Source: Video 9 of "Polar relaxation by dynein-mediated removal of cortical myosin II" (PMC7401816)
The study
The authors film one-cell C. elegans embryos during mitosis, follow non-muscle myosin II, and test how astral microtubules and the motor dynein relate to the cell cortex and to cleavage furrow formation.

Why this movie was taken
To view myosin II and microtubules together at high time resolution. It is a close-up of the posterior side of an otherwise untreated embryo in anaphase, expressing NMY-2::tagRFP-T (myosin II, magenta) and tubulin::YFP (microtubules, green). Spinning disk confocal, embryo midplane (five z-slices, 0.5 µm steps), embryo mounted without compression at about 21 °C. One panel. Frames are 1.7 s apart; the printed clock runs from -3.4 to 20.5 s, and the same sequence is shown three times. Scale bar 5 µm. Arrowheads were added by the authors: red for a myosin II particle they follow, blue for myosin II peaks at the cortex on either side of it.

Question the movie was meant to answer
How does myosin II at the posterior cortex behave over time in relation to astral microtubules, and does the neighbouring cortical myosin II change?

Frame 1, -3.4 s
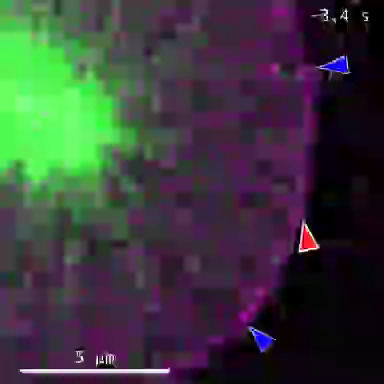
The posterior end of the one-cell embryo is in anaphase, its spindle pole facing a cortex that still carries myosin II. NMY-2 motors work on actin filaments beneath the plasma membrane to generate cortical tension. As cytokinesis begins, RhoA activation concentrates contractility at the equator, while asters help keep the poles weaker. From other work, cortical dynein, held by the GPR-1/2–LIN-5 complex, walks toward microtubule minus ends at the centrosome; because it is anchored, it pulls the aster toward the cortex, most strongly at the posterior. If dynein were instead coupled to a loosely held piece of cortex, it could carry that piece inward. The movie can test whether polar myosin leaves this way, or is lost by local disassembly or by flow along the cortex.

Now the dense tubulin of the posterior aster ends roughly 6 µm from the cortex; the fine astral microtubules that should span this gap are not resolved. NMY-2 forms a thin, uneven cortical layer over a dim cytoplasmic pool, with small clusters near the two flanking sites, clearest at the lower one. At the site the authors follow, myosin is still within the cortical layer, with no distinct particle separated from it. This is the baseline for judging any departure or neighbouring change.

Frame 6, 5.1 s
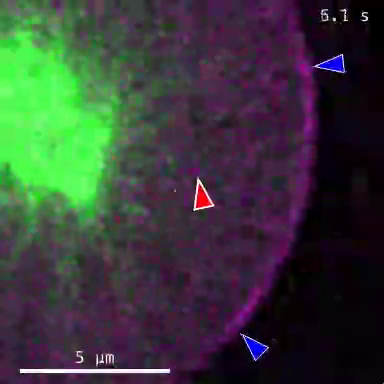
Myosin II has left the posterior cortex as a particle heading for the aster. It starts slowly: at 1.7 s the NMY-2 spot is clear but only about 1 µm inside the cortex. It then advances about 1.3-1.4 µm per frame, near 0.8 µm/s, and by 5.1 s lies some 3.5-4 µm deep, a little over halfway to the dense tubulin. The spot is lost in the cytoplasmic signal at 3.4 s and modest at 5.1 s, so that part of its path leans on the authors' marks. Speed and heading fit dynein carrying a loosened scrap of actomyosin toward microtubule minus ends, with the slow start probably reflecting detachment. They argue against local disassembly or flow along the cortex, though inward cytoplasmic flow or another motor remains possible, since neither dynein nor a microtubule track is resolved.

The flanking peaks stay about 9 µm apart through 3.4 s, then separate by 0.3-0.4 µm by 5.1 s. Between the departure site and the upper peak the cortex meanwhile gains NMY-2, probably by local gathering or flow, although a focus change could add to it. The dense aster shifts sideways toward the departure side, probably anaphase spindle rocking under unequal cortical pulling.

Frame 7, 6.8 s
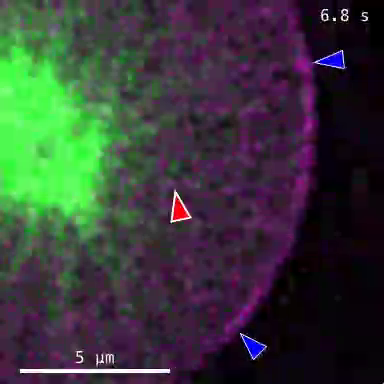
The myosin particle keeps moving inward, but more slowly. By the authors' mark, NMY-2 advances about 0.9 µm (near 0.5 µm/s) to roughly 4.4 µm below the cortex, leaving under 2.5 µm to the dense tubulin. Its latest step veers sideways, some 40° off the line to the aster centre, but the centre itself moves about 0.3 µm away from the posterior cortex and 0.2 µm to the same side. Relative to the aster the particle therefore gains roughly 0.5-0.6 µm on a fairly direct path, as a dynein cargo on a swinging astral array would; local cytoplasmic flow could do the same. The spot is now almost lost in the cytoplasmic myosin, so one step cannot establish true slowing, and fading could mean disassembly or drift out of focus.

The cortex just beside the departure site dims, so removal of myosin may have left that stretch depleted, while the stretch toward the upper peak stays bright. The marked peaks separate by only 0.1-0.2 µm, too little to show cortical recoil.

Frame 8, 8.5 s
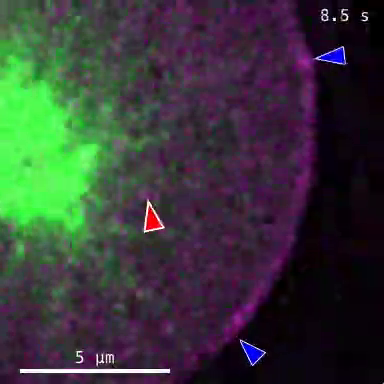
The myosin particle stays on an inward path, and the aster's own motion explains much of its sideways veer. By the authors' mark, NMY-2 moves about 0.9 µm (0.55 µm/s) to about 5 µm deep, leaving about 2 µm to the dense tubulin. The aster centre meanwhile shifts about 0.6 µm, both away from the posterior cortex and sideways, so the particle gains only about 0.4 µm on it. Measured relative to the centre, that gain points almost straight inward, as expected for dynein cargo on an astral microtubule that moves with the aster. Cytoplasm dragged along by the aster could contribute, and a spot this faint still gives a rough track. The aster displacement fits continued spindle rocking.

At the cortex, the marked myosin peaks separate by about 0.3 µm, more than in the previous step, and the clusters shift outward with their marks, so the cortex between them is probably relaxing or being drawn apart. Myosin in the stretch toward the upper peak, bright until now, falls sharply, much more than so small a stretch could dilute it.

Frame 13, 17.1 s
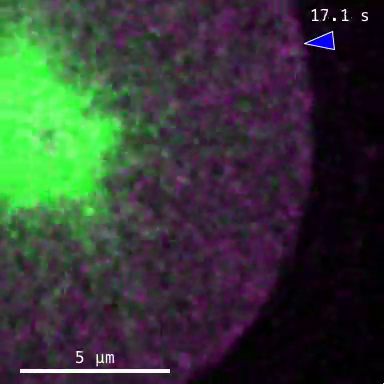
The posterior cortex is spreading apart as it loses myosin. The marked NMY-2 peaks separate in every frame, by about 1.3 µm between 8.5 and 15.4 s (roughly 0.19 µm/s), to about 11 µm, and the upper cluster moves with its mark, so cortical material itself is displaced. The lower peak is unmarked by 17.1 s, when its cluster dims abruptly near the edge of view. Myosin between the peaks reaches almost the cytoplasmic level by about 13.7 s while the cytoplasmic pool persists. Stronger neighbouring cortex probably pulls on a weakened pole, although general flow toward the equator could do the same, and focus or bleaching may add to the dimming.

The particle's inward run ends: its mark slips outward about 0.5 µm at 10.3 s, then disappears, suggesting cargo release, disassembly or defocus. An unmarked NMY-2 spot nearby at 13.7–15.4 s could be the same particle. The aster first retreats about 0.5 µm from the posterior cortex by 12.0 s, then between 13.7 and 17.1 s swings over 1 µm toward that cortex and sideways away from the spot, probably under renewed cortical pulling.

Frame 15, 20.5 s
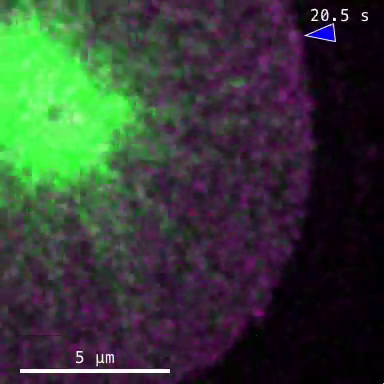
The posterior cortex ends the sequence with little myosin at its centre, while its flank may still be drawing away from the pole, though less steadily than before. The upper NMY-2 peak, by its mark, first slips back about 0.15 µm, then moves away about 0.4 µm, a net 0.3 µm. With the lower peak unmarked, the separation can no longer be measured. NMY-2 remains patchy along both flanks; the bright spot low on the cortex at 20.5 s is too brief to show renewed assembly.

The aster keeps swinging. Its centre moves about 0.5 µm toward the posterior cortex and sideways by 18.8 s, then mostly sideways toward the upper flank, about 0.8 µm sideways in all. Continued unequal cortical pulling probably drives this rocking.

No second myosin particle can be followed inward. Particle departure followed by flank separation fits dynein-assisted weakening of the pole, but one event cannot establish cause or exclude general cortical flow.

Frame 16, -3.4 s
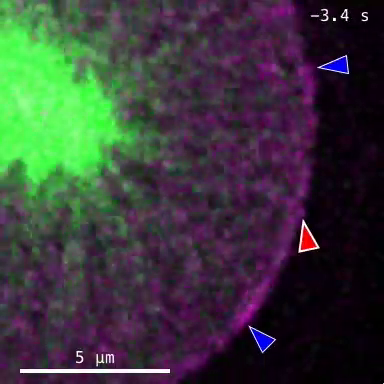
The replay has begun, so the brighter cortical myosin at -3.4 s is the starting state again and not reassembly at the pole after 20.5 s. Set against the end state, it shows the net change over 24 s. The posterior cortex began with a nearly continuous NMY-2 layer running from the particle's departure site to the lower flank cluster, and ended with that stretch at about the cytoplasmic level. The cytoplasmic pool falls only about a tenth over the same time, so bleaching alone is an unlikely explanation, though a focus shift could contribute.

The marked peaks start about 9 µm apart, so some 0.8 µm of their widening came before 8.5 s, most of it after 3.4 s: the cortex was probably already yielding while the particle moved inward. The upper peak ends about 1.1 µm farther from the pole. Depletion beyond the particle's own site suggests its removal alone does not account for the loss; dispersal, disassembly or cortical flow probably contributes.

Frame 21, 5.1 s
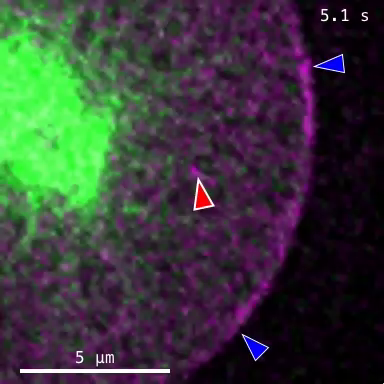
The myosin II particle leaves the posterior cortex before that cortex measurably widens. At 0.0 s NMY-2 forms a clear clump bulging inward while still touching the cortical layer, so something is probably pulling on material not yet fully detached. It advances at about 0.3 µm/s until 1.7 s, then at nearly 0.8 µm/s once clear. This jump fits dynein on an astral microtubule freed from cortical resistance, although neither is resolved. The particle is distinct at 0.0, 1.7 and 5.1 s but hardly above background at 3.4 s, where the mark carries the track.

The marked flanking peaks stay about 9 µm apart through 3.4 s, then separate by 0.3-0.4 µm by 5.1 s, so widening follows release by a few seconds. That order suits local weakening followed by recoil, but does not exclude general cortical flow. NMY-2 does not simply decline in this interval: the cortex between the departure site and the upper peak brightens steadily from 1.7 s and by 5.1 s stands about twice as far above the cytoplasm as at 0.0 s, probably local gathering of myosin. The aster centre swings about 1 µm toward the departure side, continuing to fit spindle rocking.

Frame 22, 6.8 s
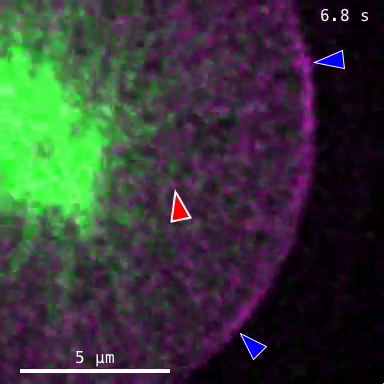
The myosin II particle probably keeps travelling inward, but NMY-2 loses its distinct signal within one frame: the short streak seen at 5.1 s cannot be told from cytoplasmic myosin by 6.8 s, so only the authors' mark carries the track. Loss this abrupt suits departure from the focal volume or breakup of the particle; the movie cannot separate them.

The aster centre moves about 0.25 µm from the posterior cortex and 0.3 µm sideways toward the departure side. This accounts for much of the particle's own veer, so no bent microtubule is needed. Relative to the aster, the mark gains about 0.6 µm on a fairly direct line, as expected for a cargo on a moving astral array, or for cytoplasm partly dragged with it.

Myosin now drops along the cortex just beside the departure site, on its lower side, while the stretch toward the upper peak stays bright. Depletion thus appears first close to where the particle left, as local removal would predict, though disassembly there would look the same. The flanking peaks separate by a further 0.1 µm, mostly at the upper one, a step within marking error.

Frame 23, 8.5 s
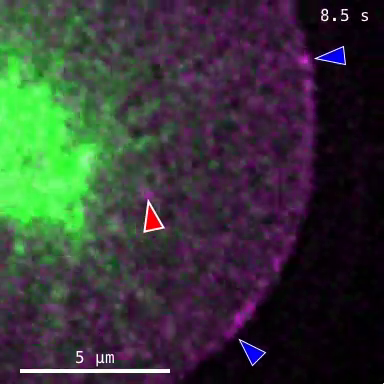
The myosin II particle survives its inward trip. A compact NMY-2 spot reappears at the authors' mark, about 0.95 µm further in (near 0.55 µm/s), so breakup by 6.8 s, which I left open, now looks unlikely; a brief focus change or noise better explains that gap. The spot closes from about 2.5 to 2 µm of the dense tubulin even as the aster retreats from the cortex and swings toward the departure side. It is therefore not simply riding the aster's displacement, which favours a motor such as dynein, although cytoplasmic flow remains possible. One astral microtubule bundle is faintly visible, but it lies nearly 2 µm from the particle and cannot be its track.

The marked cortical peaks separate by about 0.35 µm, shared between both sides, as a weakened pole yielding to its flanks would predict. NMY-2 dims along much of the upper cortical stretch between them, while both flank clusters look sharper, perhaps from local contraction, though one frame cannot establish that.

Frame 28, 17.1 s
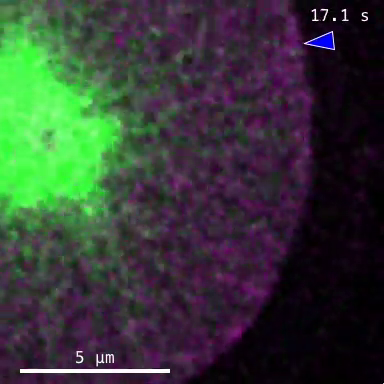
The myosin II particle probably loses its pull toward the aster and stays in the cytoplasm while the cortex it left keeps opening. After the roughly 0.5 µm outward slip at 10.3 s, a weak NMY-2 signal remains near the same place at 12.0 s, and the unmarked spot at 13.7 s lies within about 0.2 µm of it. A single stalled particle is more likely than breakup. The slip takes it outward as the aster centre retreats, and their distance grows from about 4 µm to 5.1 µm by 12.0 s, so the motor connection has probably been lost by then. It drifts about 0.25 µm more by 15.4 s, roughly the way the aster is then swinging, and is indistinct by 17.1 s. The aster centre, probably the centrosome, moves about 0.5 then 0.8 µm in those last two steps.

The flanking peaks move in opposite directions away from the pole, by about 0.55 µm above and 0.95 µm below by 15.4 s, which argues against simple rotation or drift. Myosin between them, already falling by 8.5 s, reaches the cytoplasmic level by about 13.7 s, so the loss runs alongside the widening and stretching can explain only a little of it. General flow toward the equator remains possible.

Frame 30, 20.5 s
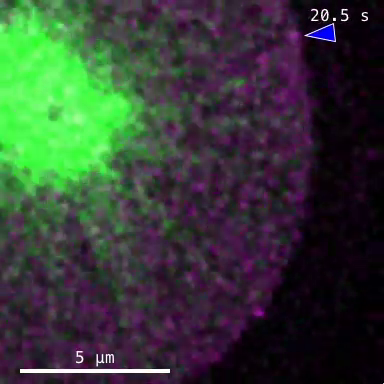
The posterior aster is still swinging toward the upper flank but on a curved path, probably as cortical pulling forces on its two sides go out of balance. Its tubulin-poor centre moves about 0.5 µm diagonally by 18.8 s, then a similar distance sideways while slipping 0.2 µm back from the posterior cortex, so the net gain toward that cortex is only about 0.2 µm. Steps smaller than the preceding 0.8 µm suggest the swing is slowing, but no reversal is seen.

The posterior cortex stays poor in NMY-2 and does not rebuild its layer. The upper peak, despite its brief backward step, ends more compact and about 0.3 µm farther from the pole, perhaps from local contraction. The unmarked lower cluster is now too dim to tell whether that flank is still withdrawing. The bright spot at 20.5 s lies over 1 µm nearer the pole than the last clear lower cluster, so it is probably not that cluster. The cytoplasmic myosin particle can no longer be followed.

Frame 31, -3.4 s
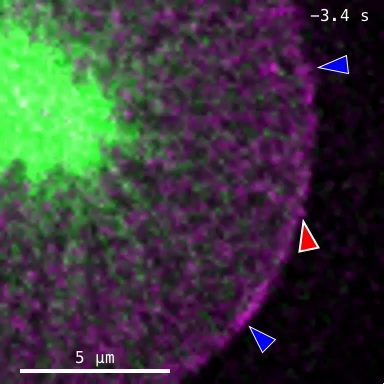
The movie has restarted, so the posterior cortex with its fuller NMY-2 layer is the state before particle departure, not recovery. Compared with the end state, the aster and cortex behave differently. The probable centrosome ends within about 0.4 µm of where it began, mostly displaced toward the posterior cortex. Its swing to the departure side and back is therefore probably close to one full rocking cycle in 24 s, somewhat slower than the mean of about 57 mHz, or 18 s per cycle, reported for anaphase spindles in these embryos (PMC13712525). Cortical myosin does not return with it, so its loss is not simply a reversible effect of aster position.

Myosin is uneven before departure: the lower flank carries a band about 1.6 µm long, brighter than the upper marked site, while the particle's site, about 4 µm from the lower mark and 5 µm from the upper, is only modestly enriched. By 20.5 s that band is gone, and the late bright spot lies near its original place, so it could be a remnant or new cluster. The upper cortical outline also sits slightly inward, so a small shape or focus change may contribute.

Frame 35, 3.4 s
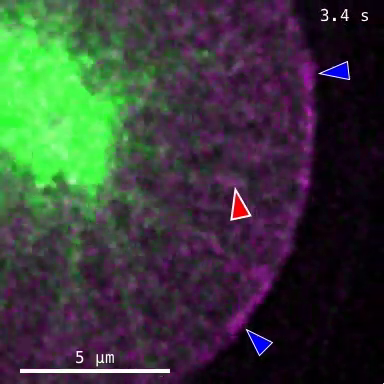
The posterior cortex loses a piece of myosin while its flanks still hold, so detachment comes first. NMY-2 bulges inward by 0.0 s still joined to the cortex, and by 1.7 s it is a compact, bright spot about 1 µm inside with no visible connection. Its mark covers only 0.5 µm during that separation, then about 1.4 µm (0.8 µm/s) in the next step. A dynein load that speeds up once its cortical links give way would behave like this, but the spot is only a faint streak by 3.4 s.

The cortex at the departure site keeps most of its layer, and the stretch toward the upper peak has begun to brighten since 0.0 s, so myosin is probably gathering there. The flanking peaks remain about 9 µm apart; they shift slightly in the same direction along the cortex, suggesting small rotation or drift rather than recoil.

The probable centrosome moves 0.4 µm toward the posterior cortex by 0.0 s, then about 0.6 µm sideways toward the departure side. The particle's inward run therefore opposes the aster's initial advance and is not simple co-movement.

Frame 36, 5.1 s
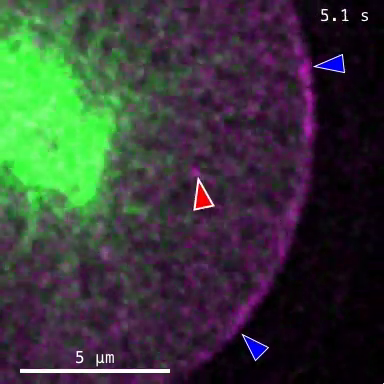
The myosin II particle is at full speed, and the cortex beside its departure site now begins to open. The NMY-2 streak sharpens into a compact spot about 1.3 µm further in by its mark (near 0.8 µm/s), matching the previous step, so the particle has not broken up. Its path points within about 10° of the probable centrosome, about 3 µm from the dense tubulin. The aster meanwhile swings roughly 0.7 µm toward the departure side, opposite to the particle's small sideways motion, so cytoplasm dragged by the swing is a poor explanation. Dynein on an astral microtubule fits better, though no track is resolved.

The flanking peaks separate by about 0.4 µm, moving opposite ways (roughly 0.3 and 0.2 µm), unlike their earlier shared drift; local recoil or general flow could cause this. The layer between them is still continuous, and toward the upper peak NMY-2 brightens again, to about twice its level above the cytoplasm at 0.0 s. Widening thus begins before broad myosin loss, and the upper stretch is probably gathering myosin or contracting rather than being stretched, unless a focus change adds to it.

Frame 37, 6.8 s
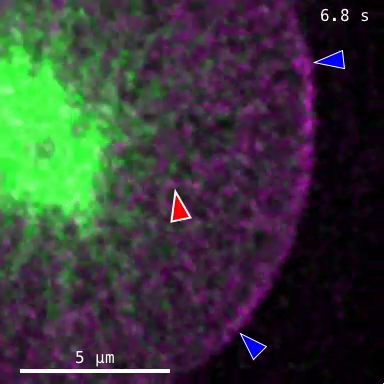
The myosin II particle probably continues toward the aster, but more slowly, and its identity is least secure here. Its mark advances about 0.9 µm (0.5 µm/s, down from 0.8), while the compact NMY-2 spot gives way to a faint patch there and a similar one roughly 0.7 µm behind. Brief defocus or noise could do this as well as breakup.

The probable centrosome retreats about 0.25 µm from the posterior cortex and moves about 0.3 µm sideways toward the departure side, which accounts for much of the particle's 0.4 µm veer. Relative to it, the particle gains about 0.6 µm, some 20-25° off centre. Dynein on a swinging or slightly bent microtubule, or cytoplasmic flow, could produce that.

The flanking peaks separate by only about 0.1 µm, mostly above, where the cluster moves with its mark, so the cortex is at most opening slowly. Its myosin is now uneven: the layer just beside the departure site, on its lower side, has faded, while the stretch toward the upper peak remains bright. Loss beginning near that site fits local removal, though disassembly there would look the same.

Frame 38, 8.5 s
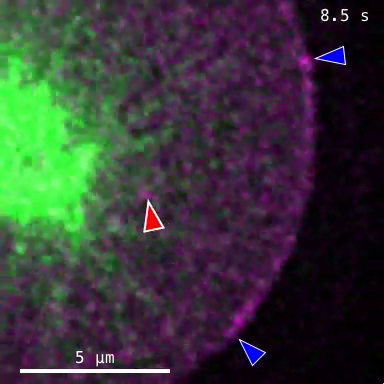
The myosin II particle is still moving inward, but over this step more than half of its motion is shared with the aster. The compact NMY-2 spot is back at its mark, about 0.95 µm further in (0.55 µm/s), while the probable centrosome shifts about 0.55 µm in a similar direction. The particle therefore gains only about 0.4 µm on it, aimed almost straight inward. A slowed dynein cargo on a swinging astral array, or cytoplasm dragged with the aster, would both fit, so this step alone is weak evidence for a motor.

The marked flanking peaks separate by about 0.35 µm. The upper cluster shifts only about 0.1 µm, as does its mark, and the lower cluster moves outward 0.2-0.3 µm with its own, so the opening is modest but real. NMY-2 falls by about half along the upper stretch that had been brightening until now, so that enrichment was transient. A stretch of about 4% is far too small to dilute it that much; myosin disassembly, local gathering into the clusters, which both brighten, or a focus change probably contributes.

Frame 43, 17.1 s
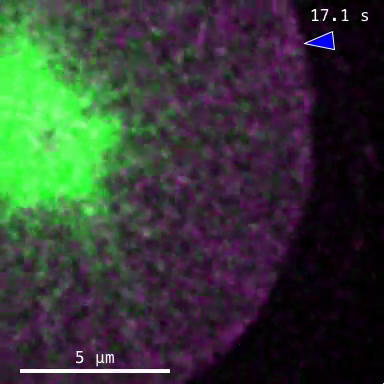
The posterior cortex keeps opening after the particle's inward run has ended, at about the pace set earlier. The marked NMY-2 peaks separate by about 1.3 µm to 11 µm by 15.4 s, some 0.2 µm/s from 10.3 to 13.7 s and slightly more slowly afterwards, as a weakened pole yielding to its flanks might. This is only about 13% widening, too little for dilution alone to empty the layer, which is near the cytoplasmic level by 13.7 s. Both flank clusters also dim by 17.1 s, so myosin is probably disassembling or leaving focus, not simply gathering there.

The probable particle reverses and then stalls: it slips about 0.6 µm outward at 10.3 s, holds within about 0.1 µm until 13.7 s, then moves about 0.25 µm by 15.4 s, if the unmarked NMY-2 spot is the same object. The aster retreats about 0.5 µm by 12.0 s while the particle slips outward, so the particle has probably lost dynein pulling, though cytoplasmic flow or another motor could carry it. The aster then swings toward the posterior and upper cortex, in growing steps (roughly 0.2, 0.5, 0.8 µm), consistent with rocking.

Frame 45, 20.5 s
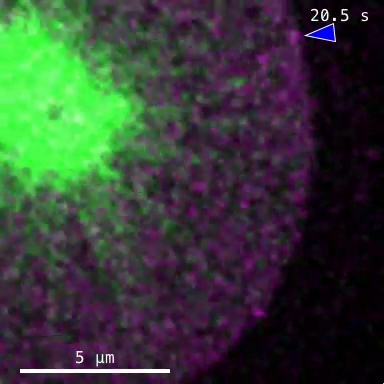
The posterior aster is still rocking while cortical opening has become unsteady. The probable centrosome moves about 0.5 µm, mainly toward the posterior cortex, then about 0.6 µm sideways toward the upper flank with a slight retreat. Both steps are smaller than the preceding 0.8 µm, but the second is no smaller than the first, so the swing is past its fastest without clearly slowing to a stop. Unequal dynein pulling on the aster's two sides probably drives this.

The posterior pole stays poor in NMY-2. The upper flank peak steps about 0.15 µm back, then 0.4 µm away. On the lower flank, the late bright spot has a fainter candidate precursor at 18.8 s about 0.4 µm farther from the pole, and the rest of that flank is too dim to show whether it is still receding.

A weak NMY-2 speck 1.2–1.3 µm inside the upper cortex persists for two frames but makes no inward run. The original particle is lost among cytoplasmic specks.

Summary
In the C. elegans one-cell embryo, cortical NMY-2 generates tension, while dynein (from other work) pulls on astral microtubules, most strongly at the posterior. In anaphase the posterior cortex begins with an uneven myosin layer (-3.4 s). A clump bulges inward by 0.0 s and is separate by 1.7 s. It runs toward the aster at about 0.8 µm/s, then 0.5 µm/s, and is about 5 µm deep by 8.5 s. It then probably slips back 0.6 µm, stalls, and is lost by 17.1 s.

The flanking myosin peaks stay about 9 µm apart through 3.4 s, begin separating by 5.1 s, and are 11 µm apart by 15.4 s. Myosin between them changes unevenly: toward the upper peak it about doubles above the cytoplasm by 5.1 s, fades beside the departure site by 6.8 s, falls in the upper stretch from 8.5 s, and is near the cytoplasmic level by 13.7 s. Meanwhile the aster swings toward the departure side and back, probably spindle rocking. The simplest reading is that dynein strips actomyosin from the pole, which then yields to its flanks, alongside a broader loss of myosin.

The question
Partly. Posterior myosin leaves the cortex as a particle moving toward the aster (0.0, 1.7, 5.1 and 8.5 s; at background level at 3.4 and 6.8 s, when the authors' marks carry much of the track). Neighbouring cortical myosin does change: its peaks move apart after detachment (3.4 to 15.4 s), and the layer between them fades (6.8 to 13.7 s). This order fits local weakening followed by recoil.

The microtubule link is inferred from direction and speed, since no microtubule is resolved along the path and dynein is unlabelled. One event cannot establish cause or exclude general flow toward the equator. Cytoplasmic signal falls only about a tenth, so bleaching explains little of the fading, but defocus may add. In this study's companion movie of a dynein-depleted embryo, no particle runs are visible, yet the posterior cortex is already poor in NMY-2; its timing is not matched, but it warns against crediting all clearing to particles.

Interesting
1. The particle probably reverses once, then stays put from 10.3 to 13.7 s, which could mean motor release, cytoplasmic flow or a retracting membrane tether. Confidence is low, because the later spot is unmarked. Tracking many particles in 3D alongside labelled dynein and inert tracer beads would test it.

2. The clump bulges, creeps at about 0.3 µm/s, then jumps to 0.8 µm/s, as if cortical or membrane tethers give way. Membrane invaginations pulled by cortical force generators grow at 0.91 ± 0.66 µm/s in NMY-2-depleted embryos and also occur, more rarely, at the untreated posterior (PMC2924899), and a companion movie shows NMY-2 at the tip of one, so the particle may carry membrane. Confidence is moderate for the speed change and low for the cause. A membrane marker, an F-actin probe and altered cortical stiffness would test it.

3. Myosin loss is broader and deeper than one particle or roughly 20% widening should produce, and the lower band also disappears. Reduced RhoA activation is a candidate, since the RhoGEF ECT-2 is depleted from the posterior cortex by Aurora A, and its asymmetry does not need dynein heavy chain (PMC9799973). Confidence is moderate for the mismatch, low for the mechanism. Photobleaching recovery, a RhoA sensor and full-depth imaging, with and without GPR-1/2, would separate these from focus loss.

4. Myosin rises before it falls in the upper stretch (1.7 to 6.8 s), as if cortex gathers beside the site that lost material. Confidence is moderate for the rise, low for the cause; tracking individual cortical foci in surface views would test it.

